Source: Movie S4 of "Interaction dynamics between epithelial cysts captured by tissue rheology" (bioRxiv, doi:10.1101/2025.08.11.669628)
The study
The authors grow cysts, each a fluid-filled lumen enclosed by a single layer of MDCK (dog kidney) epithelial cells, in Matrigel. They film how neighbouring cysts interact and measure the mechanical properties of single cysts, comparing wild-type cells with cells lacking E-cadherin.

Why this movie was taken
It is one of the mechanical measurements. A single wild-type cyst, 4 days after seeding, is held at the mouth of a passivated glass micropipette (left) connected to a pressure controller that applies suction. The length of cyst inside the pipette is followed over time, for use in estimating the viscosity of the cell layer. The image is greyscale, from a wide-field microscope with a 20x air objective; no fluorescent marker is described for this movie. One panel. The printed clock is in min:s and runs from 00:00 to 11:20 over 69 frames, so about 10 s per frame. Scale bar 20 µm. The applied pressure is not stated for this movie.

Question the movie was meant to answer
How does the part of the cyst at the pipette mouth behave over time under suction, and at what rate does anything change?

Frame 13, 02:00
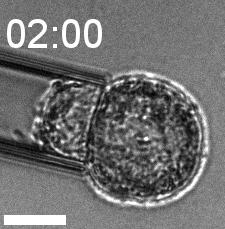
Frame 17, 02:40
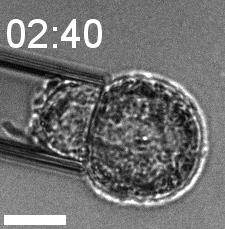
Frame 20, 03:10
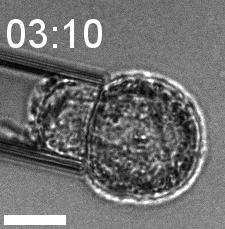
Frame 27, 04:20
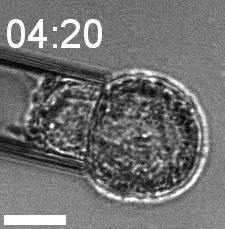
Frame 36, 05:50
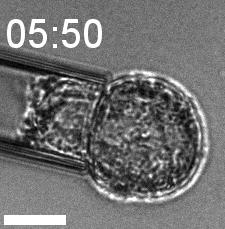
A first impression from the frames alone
Material builds up ahead of a nearly stalled inner dome, so the tongue creeps at two rates. Frames: an inner contour separates from the fringe by 02:00, and the granular zone ahead of it deepens from a few micrometres to about 8-9 µm by 05:50. From the notes, the front averages about 0.018 µm/s over 03:10-08:10 against 0.006-0.008 µm/s for material behind it. By eye, the tip of the pale inner pocket stays roughly 10-11 µm from the rim between 05:30 and 08:10 while the front advances. Inference: cells may be thickening, piling up or herniating basally out of the layer while the lumen pocket hardly advances. A one-length viscosity analysis would then mix tissue flow with cell escape or swelling.

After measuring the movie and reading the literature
Sucked-in cyst tip outruns the material behind it
In one hollow ball of kidney cells sucked into a glass pipette, the ragged leading edge crept forward faster than the inner contour behind it, mostly in the first two minutes, and the gap stopped growing once suction appeared to be reduced; the images cannot show whether cells bulge, pile up or escape.

What cannot be tested comes first: this is one unlabelled cyst in wide field at unstated pressure. No cell layers can be counted, and the only other aspiration movie, S3, is the same cyst (match 0.958 against 0.33 for a rotated control). It is a low-suction comparison, not a repeat.

The reader saw material building up ahead of a nearly stalled inner dome. Kymographs along the pipette support a difference in rate but move most of it earlier. The gap from the front to the inner pocket edge grows in 10 of 11 lanes over frames 11-20 (median 0.037 µm/s) and in 9 of 11 over frames 20-50 (median 0.0052), the period claimed. In S3 it grows in 5 of 11 lanes (median 0.0024). The early growth therefore stands clear of S3 in most lanes; the late growth overlaps it. Neighbouring lanes overlap, and four late lanes change sign with the starting point of the trace, so this is moderate evidence.

Near the midline the late front moves at 0.011-0.012 µm/s and the inner edge at 0.004-0.0084. The midline gap is already 7.6-8.8 µm at frames 11-13 and gains only 0.8-1.6 µm after frame 20; gains near 4 µm occur in two upper lanes. The pocket creeps on rather than stalling.

When the tongue suddenly recoils, presumably because suction was lowered, the midline front jumps back 3-4 µm in one frame. Afterwards the gap grows in 0 of 11 lanes and shrinks in 7. Reversal is incomplete: a gap of about 9-11 µm remains in two midline lanes.

The tip changes from a smooth dome to rounded lobes meeting at a cusp. I favour basal bulging of tip cells still in the layer, while the inner contour follows slowly (50%). This mechanism is inferred. An out-of-focus edge (20%), cell pile-up or herniation (18%) and attached debris (12%) stay open. Nothing shows cells escaping.

The paper fits one length with a straight line after a transient and uses one thickness. Figure 3C prints the ragged tip without comment; the cell-height check in Fig. S5B is illustrated with S3, and Fig. 4A shows a short tongue. A 1.4-2.8-fold rate difference in two midline lanes is comparable with the reported spread of 2.4 ± 2.1 x 10^5 Pa.s. Related problems are known: edge cells that spoil tongue length in spheroids (PMC10045894) and suction blebs that lengthen aspirated single cells (PMC4255193). What remains is a measurement caveat from one cyst.

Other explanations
1. Optical (about 20%): the inner contour is an out-of-focus part of the same curved surface at 20x/0.4 NA. For: fringed unlabelled contrast; seed-dependent traces; growth in some S3 lanes. Against: patches at several depths track with median correlation mostly 0.8-0.95, slower than the front. Untestable without z-stacks.
2. Cells pile up or herniate into more than one layer (about 18%). For: granular lobed front, incomplete reversal. Against: no cell seen to leave; gap shrinks after release. Untestable without labels.
3. Matrix remnant, mucus or shed membrane (about 12%). For: wispy strand ahead of the front at the lower wall, about frames 13-28. Against: lobes are continuous with the tongue and recoil with it.
Possible contributor, fluid loss: fitted outside sphere falls 44,100 to 39,700 µm3 over frames 20-50 while the tongue gains about 1,400. Suggestive only; assumes sphere and round pipette.

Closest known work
Nearest, opened: PMC10045894 (passages by keyword), spheroid aspiration. Same: creep read from the protrusion edge; loosely attached edge cells alter that edge, and such spheroids, or ones changing volume, are excluded. Differs: solid spheroids, detachment, no inner contour.
Opened: PMC4255193 (passages by keyword), single stem cells: suction triggers one or more blebs inside the pipette, which raise aspirated length and lower apparent stiffness. Same bias idea and lobes; single cells, not tissue.
Opening only: PMC12238380, MDCK lumens, no aspiration.
Left as new: only the separate inner and outer rates in one aspirated hollow cyst. Searches gave nothing closer, within open PMC titles and abstracts.

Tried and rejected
Axial phase correlation on pipette walls (streaks along the axis; 6-10 px jumps). First wall angle 17.8 degrees was wrong; 14 degrees used. Automatic steepest-edge inner tracking jumps features. My earlier statement that the S3 gap is flat came from five automatic lanes and is withdrawn: the same tracing as for S4 gives growth in 5 of 11 lanes. The granular outer-dome stripe gave lane-dependent rates, -0.003 to +0.015 µm/s, so no rate is claimed. No exact repeated frames.

